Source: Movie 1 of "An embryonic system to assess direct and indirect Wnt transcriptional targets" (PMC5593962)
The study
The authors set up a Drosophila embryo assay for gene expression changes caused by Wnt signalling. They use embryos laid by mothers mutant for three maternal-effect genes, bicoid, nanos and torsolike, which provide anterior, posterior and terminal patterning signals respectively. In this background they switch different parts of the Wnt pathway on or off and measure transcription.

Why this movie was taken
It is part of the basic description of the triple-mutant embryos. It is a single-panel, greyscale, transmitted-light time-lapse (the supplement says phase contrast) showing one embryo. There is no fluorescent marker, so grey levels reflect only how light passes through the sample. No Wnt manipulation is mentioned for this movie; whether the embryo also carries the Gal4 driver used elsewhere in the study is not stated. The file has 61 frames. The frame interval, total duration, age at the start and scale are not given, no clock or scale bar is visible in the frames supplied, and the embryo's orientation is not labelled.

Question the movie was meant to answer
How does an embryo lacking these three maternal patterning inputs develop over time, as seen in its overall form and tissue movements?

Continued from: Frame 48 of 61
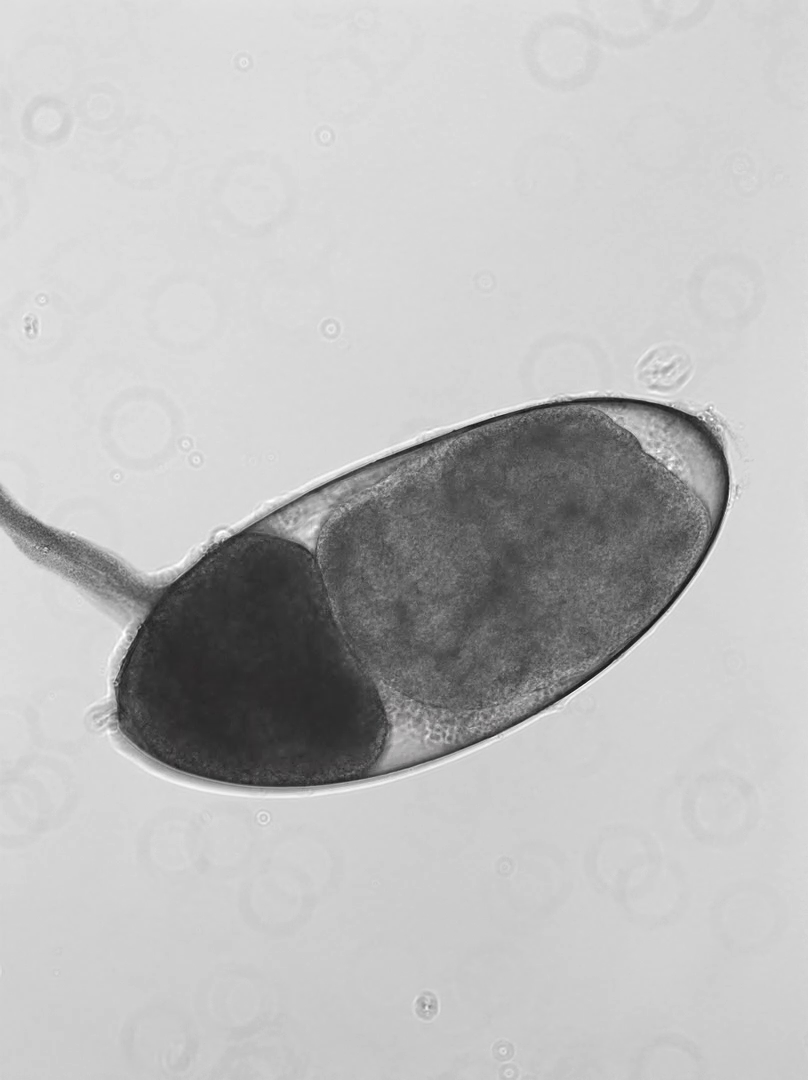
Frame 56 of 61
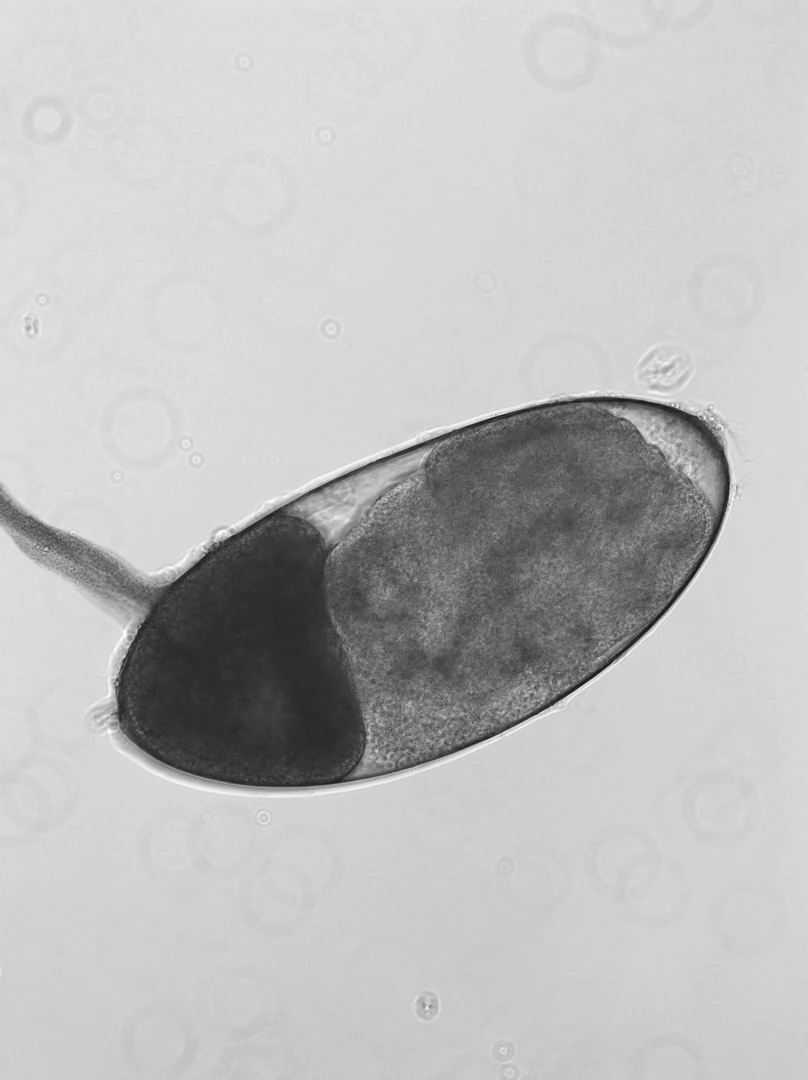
The tissue mass keeps remodelling while loose cells gather outside it, much more slowly than during the yolk expulsion. Rounded, granular bodies progressively pack the ventral cleft, replacing most of the clear fluid, and by frame 56 the smooth tissue edge behind them is hard to trace. They are probably cells shed from the tissue, perhaps dying, or mesodermal cells no longer enclosed by epithelium. Spreading of cells already shed could also contribute, and I see no individual cell leave.

Dorsally, a posterior lobe becomes set off from the anterior tissue by a deepening step, and its front creeps forward by about 3% of the egg's length. Folding or uneven epithelial contraction could produce this; it is far too small and late to read as germband extension. The posterior-dorsal outline also becomes scalloped, without regular segmental furrows. The dark streak inside the mass extends into a bent, continuous band through about frame 55, as folded layers would, and is already becoming patchy at frame 56.

The yolk sac stays sealed, but its rear face turns concave where the tissue's convex front presses in, suggesting the tissue is now the stiffer partner.

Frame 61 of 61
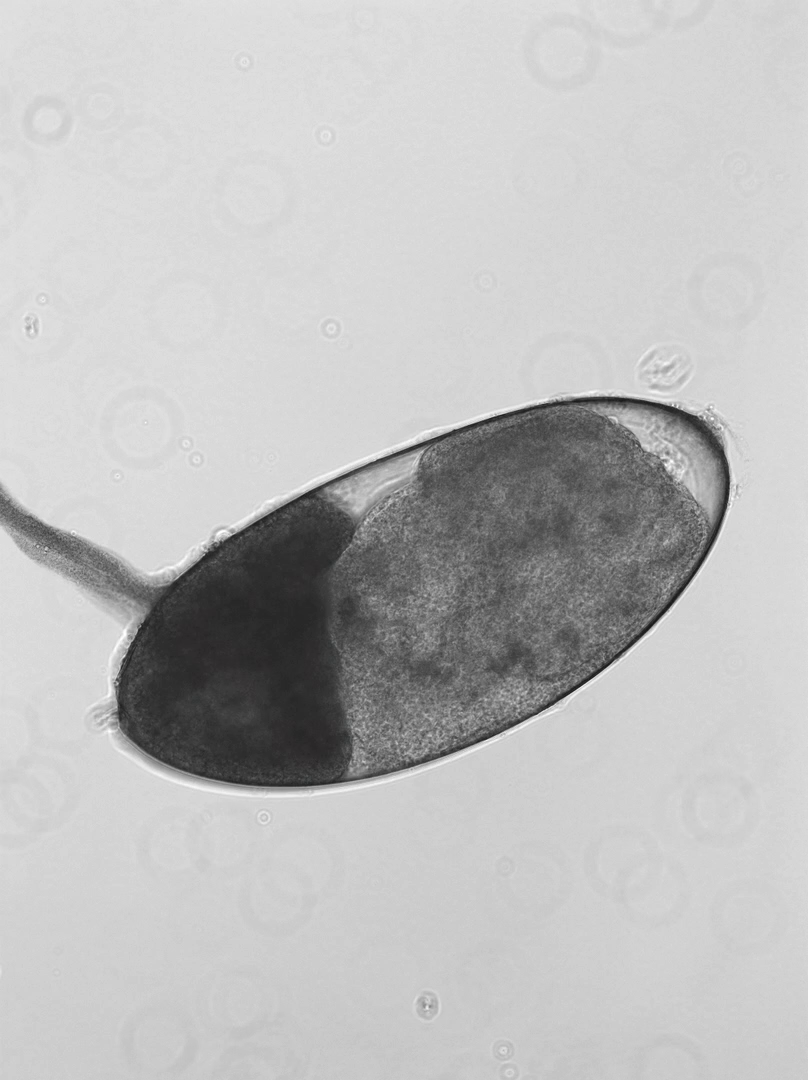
The yolk sac is still deforming as the movie ends, with yolk moving within a closed compartment. Its dorsal shoulder swells back over the front of the tissue from about frame 59, by some 5% of the egg's length, while its ventral corner draws forward by about 3%, leaving a waist where the tissue pushes in. The smooth outline, with no yolk spilling, again fits contraction of the yolk membrane or a thin covering epithelium, though pushing by the tissue could also shift the yolk.

In the tissue, the bent band finishes breaking up into separate dark patches, which makes a lasting folded layer less secure; they could be folds, clumped cells or trapped yolk. The dorsal step persists. Loose bodies still pack the ventral cleft, and brighter, refractile ones become clearer in the posterior space, perhaps dying cells.

The embryo therefore stays capable of vigorous movement, but without Bicoid, Nanos and Torsolike inputs it shows no ordered germband extension, segmental furrows or recognisable head and tail. This fits lost axial patterning, although one embryo without a control cannot prove it.

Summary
A fly embryo normally builds a cellular sheet around its yolk, then uses maternal axial and dorsoventral cues to decide which regions fold, extend or form gut. Here bicoid, nanos and torsolike inputs are missing, while dorsoventral patterning should remain. The embryo first appears as opaque yolk under an even, yolk-poor rim (frame 1), then retracts from the posterior eggshell and, less, from the anterior (frames 3–9). From about frame 12 its yolk condenses while paler, probably cellular tissue thickens around it. A pale dorsal cleft sinks inward (frames 19–25), and dorsal tissue drifts toward the posterior while ventral tissue drifts forward (clearest in frames 26–33). After further compaction, the ventral yolk–surface separation is lost (frames 38–39). Yolk then leaves rapidly as an anterior lobe (frames 39–43), probably squeezed out by contracting tissue through a weak covering. The resulting yolk sac stays smooth-edged, keeps a nearly constant area and changes shape, reversibly at frames 47–48, so something probably still encloses it. The tissue mass remodels irregularly, and rounded bodies gather outside it to frame 61.

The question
The movie answers partly. This embryo separates yolk from yolk-poor tissue and remodels vigorously (frames 9–33), but its tissue movements do not build a recognisable larval body. It ends as an anterior yolk sac beside a rounded tissue mass (frames 42–61). Germband extension is absent: during frames 18–37 tissue drifts the opposite way, and only a late dorsal lobe creeps forward, by about 5% of egg length (frames 43–61). I saw no regular segmental furrows and no clear head or tail, consistent with lost axial and terminal patterning; in torso-like mutants the posterior endoderm does not invaginate and the posterior pole does not move dorsally (PMC4636290). Cellularisation, ventral furrow formation and cell fates are unresolved. The study's companion light-sheet movie, whose legend does not state the genotype, also shows yolk breaking up and most of it gathering in a mass at one end of the egg beside a tissue mass, so the outcome may recur. Without a wild-type control or frame interval, the movie cannot separate patterning failure from damage or death.

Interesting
1. The embryo expels most of its yolk within a few frames (39–43). Built-up tissue tension may rupture or stretch a weak epithelium. I am confident of the transfer, since the sac is about as large as the compact core was, but not of the mechanism. Imaging membrane and myosin markers together, laser-cutting the covering and inhibiting Rho kinase would test it.

2. Yolk leaves at the anterior-ventral side, the direction in which ventral tissue had been drifting. That circulation, eggshell geometry or a residual asymmetry could bias the exit, or it could be chance. My confidence is low: the companion embryo also collects yolk at one end, but its axis is unlabelled. Scoring direction in many embryos, alongside wild type and single mutants, with a Hindsight stain for amnioserosa, would distinguish these.

3. Rounded bodies appear at the posterior at frame 11, sit there again in frames 27–61 and pack the ventral cleft from frame 42. The early posterior ones may be uninternalised pole cells; the later ones could be dying cells or unenclosed mesoderm. Their accumulation is clear, their identity uncertain. Staining for cleaved Dcp-1, Twist and Vasa would separate these, and live nuclear labelling would show where they originate.

